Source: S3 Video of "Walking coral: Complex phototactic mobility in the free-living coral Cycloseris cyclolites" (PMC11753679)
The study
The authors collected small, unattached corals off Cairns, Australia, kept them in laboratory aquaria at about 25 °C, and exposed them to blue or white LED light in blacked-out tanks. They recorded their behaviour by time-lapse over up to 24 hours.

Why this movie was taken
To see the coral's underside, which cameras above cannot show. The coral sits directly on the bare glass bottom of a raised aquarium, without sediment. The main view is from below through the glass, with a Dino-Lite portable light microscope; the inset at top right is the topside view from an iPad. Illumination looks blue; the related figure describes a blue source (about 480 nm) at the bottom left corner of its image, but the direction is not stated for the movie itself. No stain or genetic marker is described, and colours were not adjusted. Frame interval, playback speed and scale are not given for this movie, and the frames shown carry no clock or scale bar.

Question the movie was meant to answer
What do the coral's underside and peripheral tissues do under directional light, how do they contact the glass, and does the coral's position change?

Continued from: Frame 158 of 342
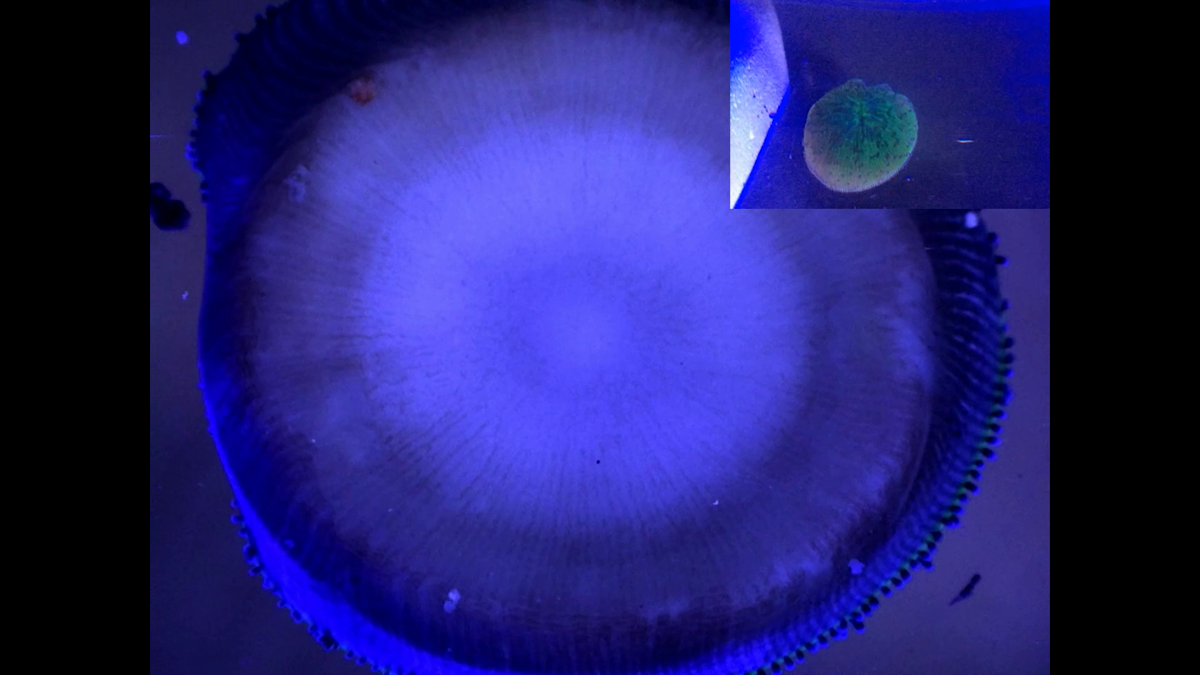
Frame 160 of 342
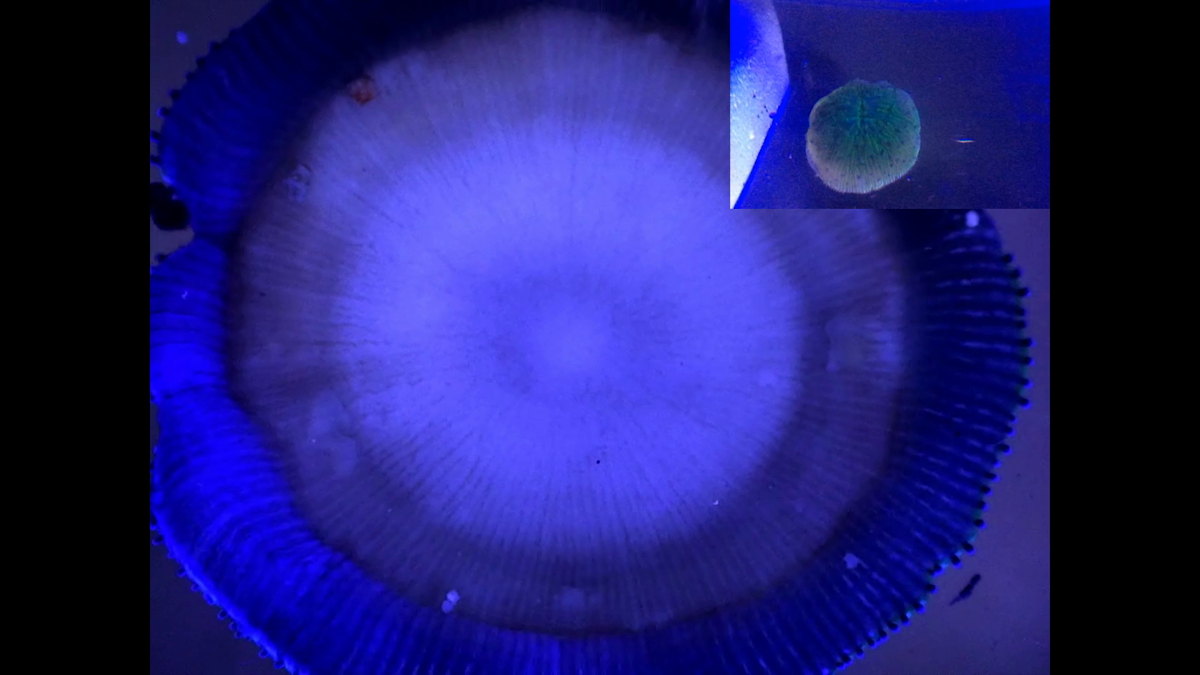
The coral fires a fifth marginal pulse, about 34 frames after the fourth, confirming the slow widening as a prelude and strengthening the case for a loose internal rhythm. Within two frames the smooth flank balloons into a broad, ribbed lobe with a deep notch. The opposite skirt also fills, its knobs mostly shrinking to beads, while oral spots fade and septa sharpen. Tentacle shortening thus again accompanies the stroke.

The skeleton again moves toward the lobed flank: costal centre and both rims shift by roughly 2–3% of disc width while specks on the glass stay fixed. The opposite skirt reaches outward even as its rim recedes, so inflated tissue probably braces there, or lifts the disc, while the leading lobe spreads. Repeated direction supports stepwise travel, though this shift must still survive retraction. The leading flank is also brightly lit, which hints at movement toward light but does not establish it.

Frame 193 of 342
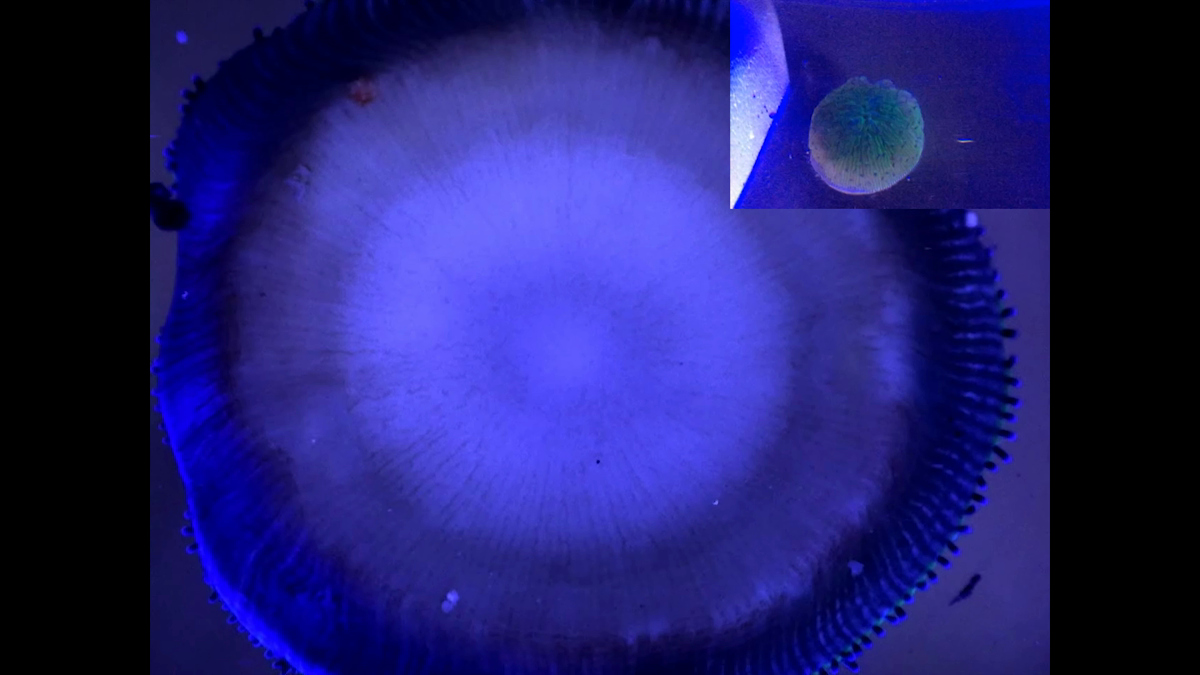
The coral completes its fifth stroke with a further small slide, recovers, and begins inflating again, right on the loose rhythm of about 33 frames. At the start, as the ballooned leading lobe puckers, the body advances about 1% of disc width more in the same direction. The lobes then shrink, their notches still open, and merge into a smooth band. Knobs on the opposite margin lengthen as aboral patches blur, so the tentacles probably refill once the marginal muscle has gathered in the skirt.

A row of small knobs now stays visible along part of the leading flank during rest, further evidence that tentacles there are usually hidden. This flank then widens slowly and faster at the end, and a new shallow notch forms. On the oral face, septa become clearer and the edge frills, while the opposite underside tentacles remain long: probably the prelude to a sixth stroke.

After the early slide the costal centre holds its place against fixed specks, with no rebound as the skirt retracts. The fifth step, about 3.5% in all, is therefore retained, favouring ratchet-like steps over reversible tilt. The light's direction remains unconfirmed.

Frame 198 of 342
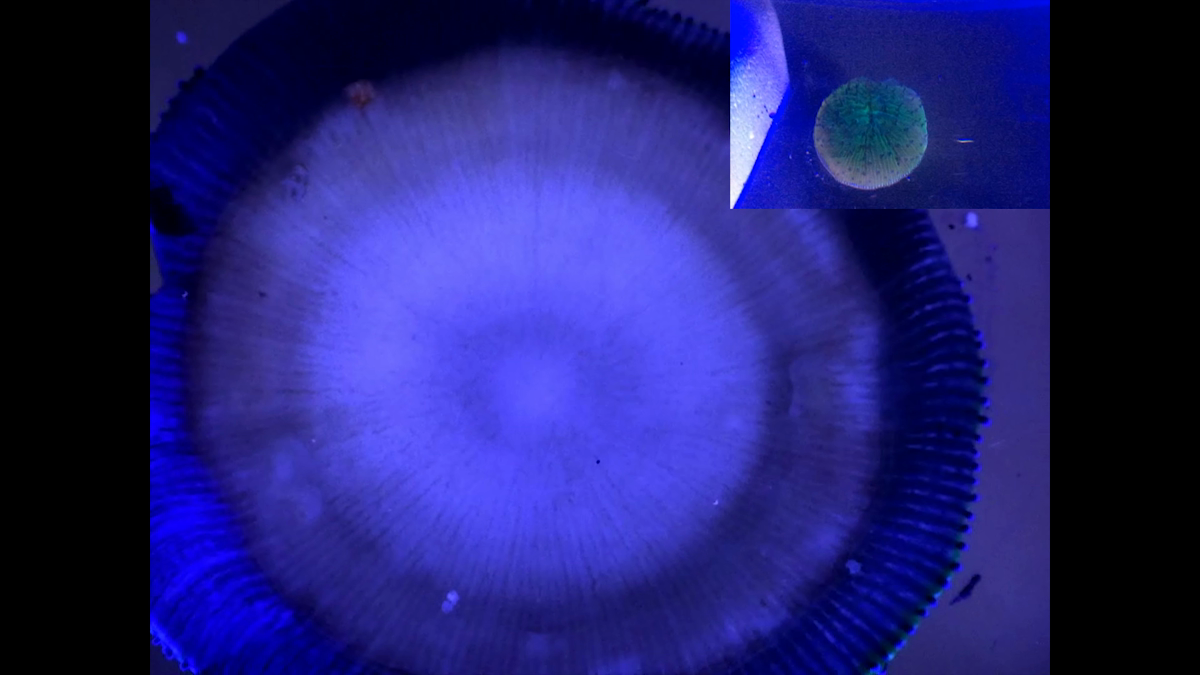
The coral fires its sixth stroke, about 35 frames after the fifth, and makes its largest step so far. The sequence separates two phases. The skirt first balloons abruptly on both flanks while the skeleton barely moves. Then, with the skirt still broad, the costal centre, both rims and the pale aboral patches slide together past fixed specks, in two successive steps totalling 6–7% of disc width, toward the brightly lit leading flank. A shift this uniform is hard to explain by tilt or refocusing.

The trailing skirt first reaches backward, its knobs shrinking to beads, then its edge is carried forward with the body. Inflated tissue therefore probably takes some weight off the skeleton or braces against the glass first, before muscle contraction pulls or pushes the disc along; neither lift nor grip is directly visible. The topside disc swells and steps forward at about the same time, and sharper septa on the oral face again suggest tentacle withdrawal. Whether the step survives retraction, and whether this flank faces the source, remain open.

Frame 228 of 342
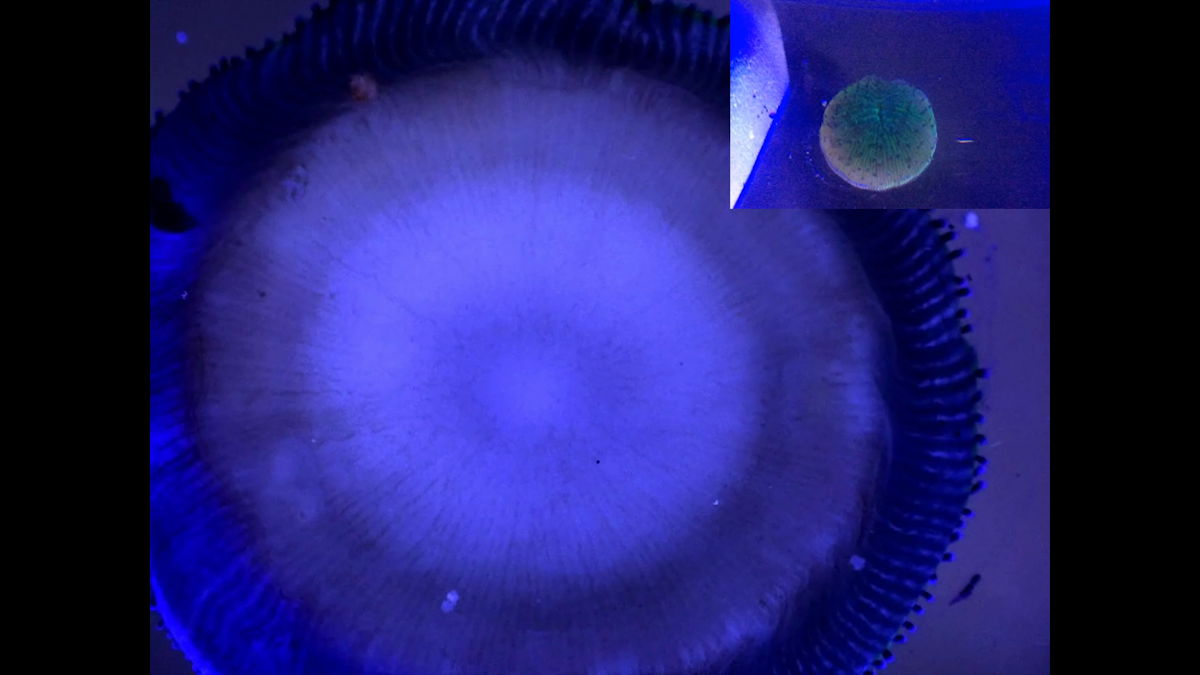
The coral keeps the ground gained in its sixth stroke and recovers without pulling its skirt back to a thin band. The costal centre and aboral patches stay almost where the stroke left them relative to fixed specks, so this step survives recovery, supporting ratchet-like travel.

Tentacles return early: dark spots reappear on the oral face, then beads on the trailing edge lengthen into dark knobs while the skirt there remains broad and pleated. The two can therefore be expanded together, which weakens the earlier idea that fluid must leave one to fill the other; tentacle shortening during strokes is more likely active muscle contraction.

The leading lobe draws in modestly, baring knobs, then widens again at the end, as trailing pleats also loosen. About 30 frames after the sixth stroke, this is probably another prelude. From above, the disc has by then already swollen, lost most of its tentacle spots and stepped forward by somewhat under a tenth of its width. Earlier strokes appeared above and below almost together, so the topside view now probably runs slightly ahead and shows the coming stroke. The aboral patches blur below, perhaps as tissue swells between skeleton and glass, though grip remains unseen and the light's direction unconfirmed.

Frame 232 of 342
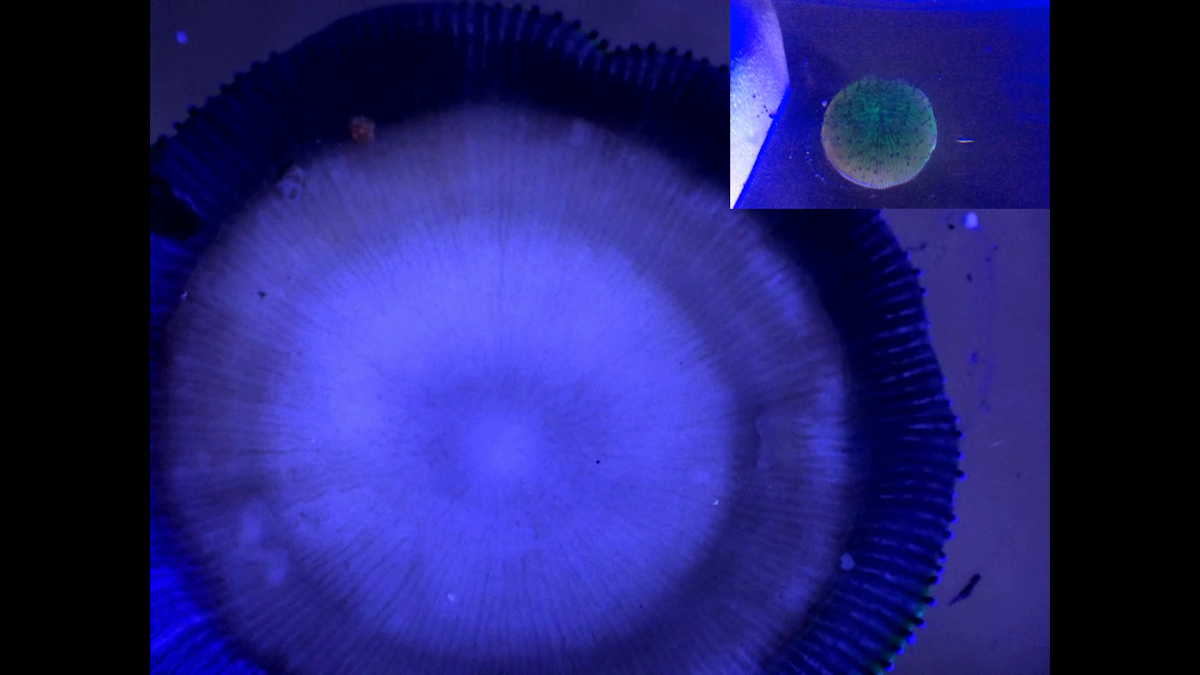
The coral fires its seventh stroke, about 32 frames after the sixth, and takes its largest step yet, roughly 9% of disc width. The two-phase sequence repeats. First the trailing skirt smooths and spreads, its knobs shrink to beads, and costae and aboral patches sharpen while the body shifts only about 2%. Then the costal centre, rim and patches slide together, about 7% further toward the brightly lit leading flank, past specks fixed on the glass. Inflation therefore probably prepares the body by bracing or partly unweighting it, and muscle contraction then moves it.

The trailing edge follows the disc forward and its short knobs are already distinct again, so tentacle withdrawal may be needed only for inflation, not for the slide.

Loose particles near the rim are carried partway along, suggesting that soft tissue or mucus touches material on the glass, though grip is unproven. The topside disc does not step now because it did so a few frames earlier; the two views record the same stroke with a small offset. The light's direction remains unconfirmed.

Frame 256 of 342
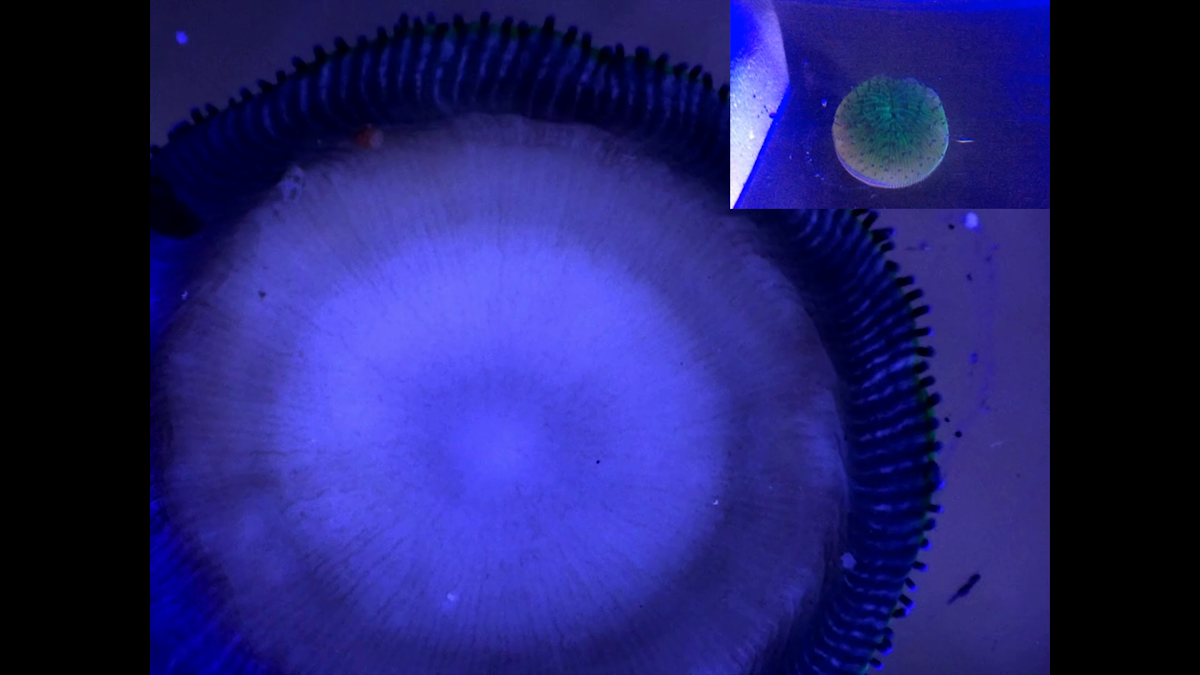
The coral recovers from its seventh stroke while holding the ground it gained. The costal centre and rim stay close to where the slide left them against fixed specks, so its largest step also survives recovery. The trailing skirt draws in modestly at first, then remains broad, and its tentacles steadily lengthen from beads into dark fingers, each roughly in line with pale radial streaks that probably mark mesenteries. Muscle relaxation with fluid refilling would explain this, and again tentacles and skirt are expanded together.

Beneath the disc, the pale patches fade and the costae blur while a fine, wavy fold appears along the trailing rim. Aboral tissue is probably swelling or loosening between skeleton and glass, resetting for another stroke.

Late in the interval, the topside disc steps forward again, by somewhat under a tenth of its width, while the underside holds still. Since it also showed the seventh slide a few frames before the underside did, this is probably the next stroke, seen early from above. It supports true travel, with the two views slightly out of step.

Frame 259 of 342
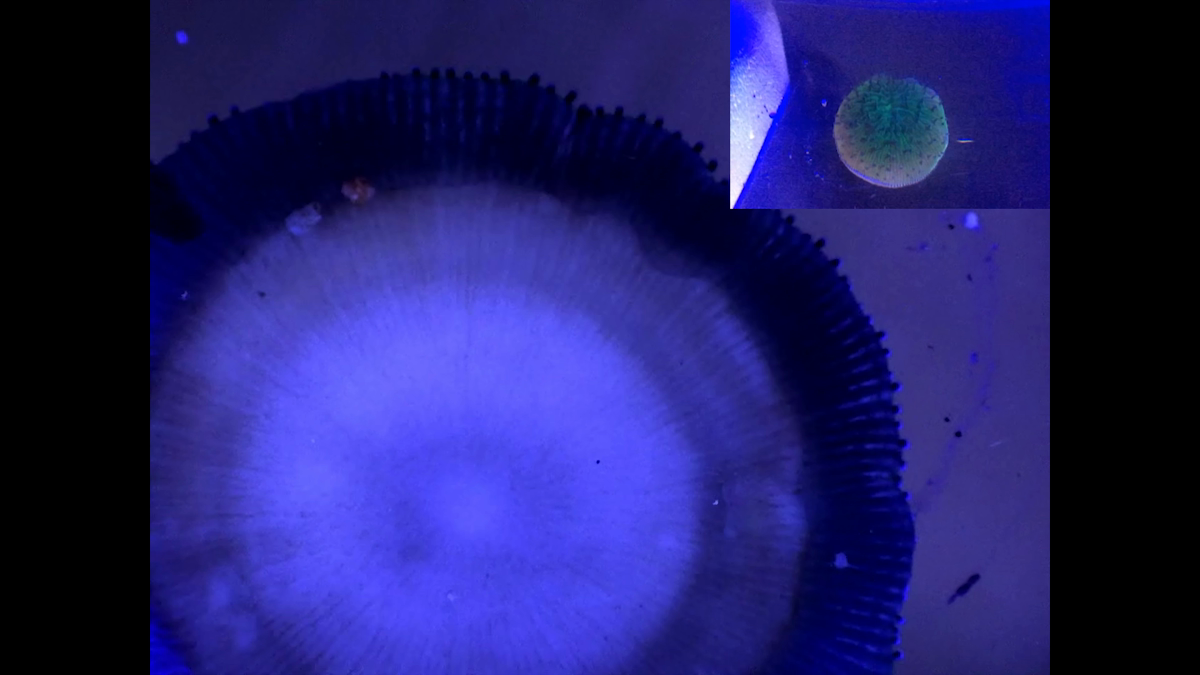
The coral fires its eighth stroke and slides another 9–10% of its width toward the brightly lit side, a step about as large as the seventh. It comes after only about 27 frames, so the rhythm is loose.

Movement comes in two steps. The trailing tentacles first shorten to knobs while costae and aboral patches sharpen and the disc already advances 3–4%. Centre, rim and patches then make a larger slide, about 6% more, past fixed specks. The first phase therefore contributes travel as well as preparation.

The trailing skirt widens mainly because the rim moves ahead of its lagging edge; the edge does not reach backward. This weakens the idea of a rearward push and fits pulling from the leading flank, now largely out of view, or unweighting plus drag.

Two loose particles by the rim are carried partway along, and a sharp dark scallop deepens there, probably folded skirt tissue. The topside disc stays put, having made the matching step a few frames earlier.

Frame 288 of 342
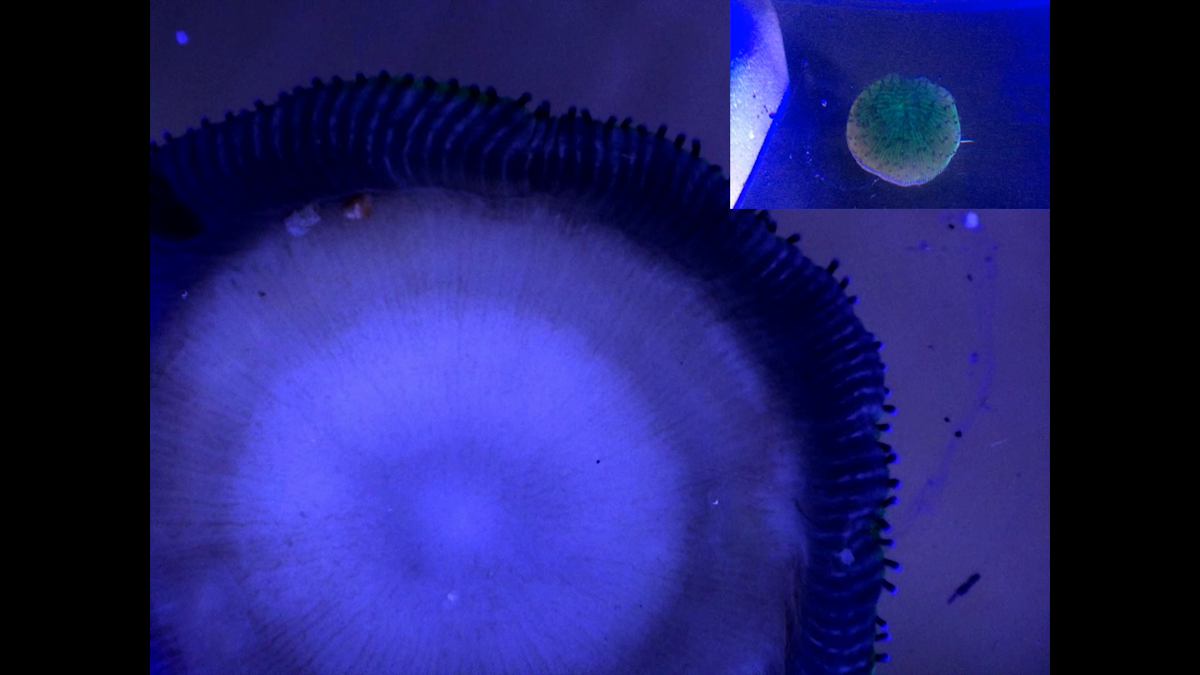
The coral finishes its eighth stroke, recovers and keeps the ground it gained. It first slides about 1.5% of its width further, as the deep scallop at the rim disappears, which fits a temporary skirt fold; costal centre and rim then hold their new places against fixed specks. The skirt edge draws in modestly, and only after that do tentacles lengthen quickly from knobs into dark fingers. Muscle relaxation and fluid refilling probably extend them, while pale radial streaks, probably mesenteries, become clearer and aboral patches soften. Tissue pigmented like the oral face shows between tentacle bases, perhaps because the margin curls under.

By the end, part of the trailing skirt has widened and its tentacles have shortened without an obvious slide. About 29 frames after the last stroke, this looks like the start of a ninth.

The topside disc has by then already swollen, with a briefly irregular outline, and stepped forward by roughly a tenth of its width. As with the seventh and eighth strokes, it probably shows the coming slide a few frames before the underside does, so both views record the same travel.

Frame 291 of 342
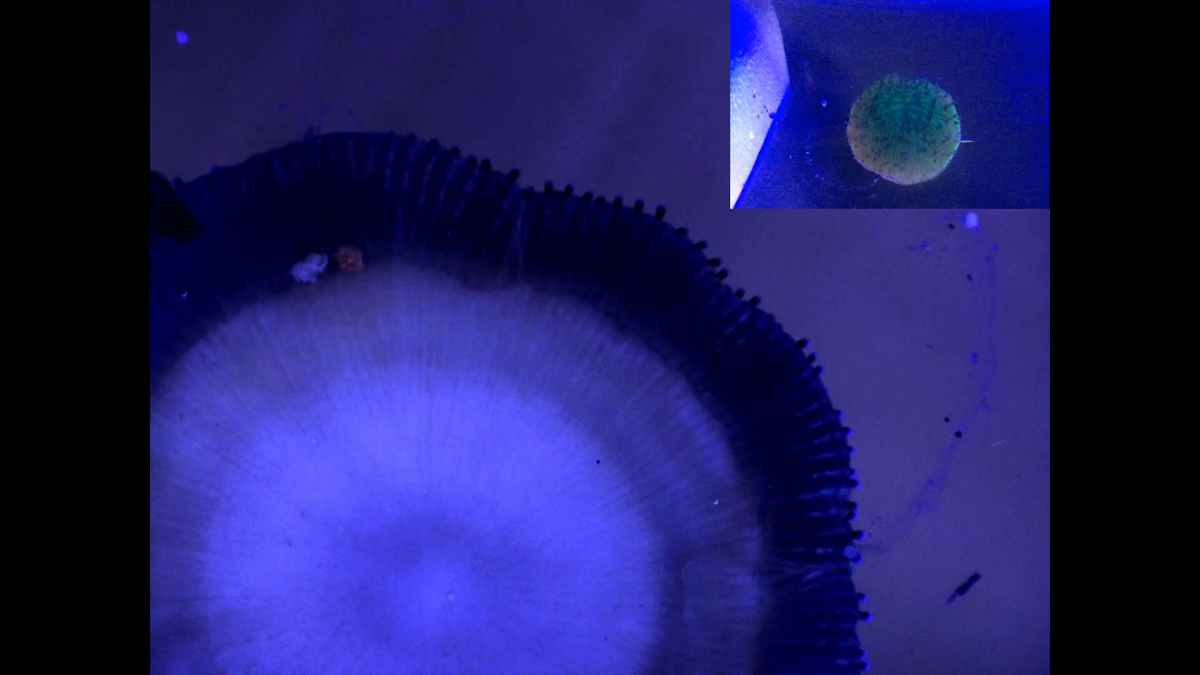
The coral fires its ninth stroke, about 32 frames after the eighth, and takes its longest slide yet, roughly 11% of disc width in the same direction. The stroke is again two-phased. The trailing margin first smooths, losing its tentacle tips along two stretches, while aboral costae sharpen and the disc advances about 3%. Centre and rim then slide more than twice as far past fixed specks, as short tentacles reappear. Tentacle withdrawal therefore again marks the preparatory phase, not the whole slide.

The skirt widens because its edge follows more slowly than the rim, favouring a pull from the unseen leading side, or unweighting, over a rearward push. Pale radial strands run into two notches, probably tissue folded or tightened under drag. Two loose particles barely move in the first phase, then travel partway and end beneath the skirt, so contact with them, perhaps through mucus, is loose.

The topside disc stays put, because it showed the matching step some six to eight frames earlier.

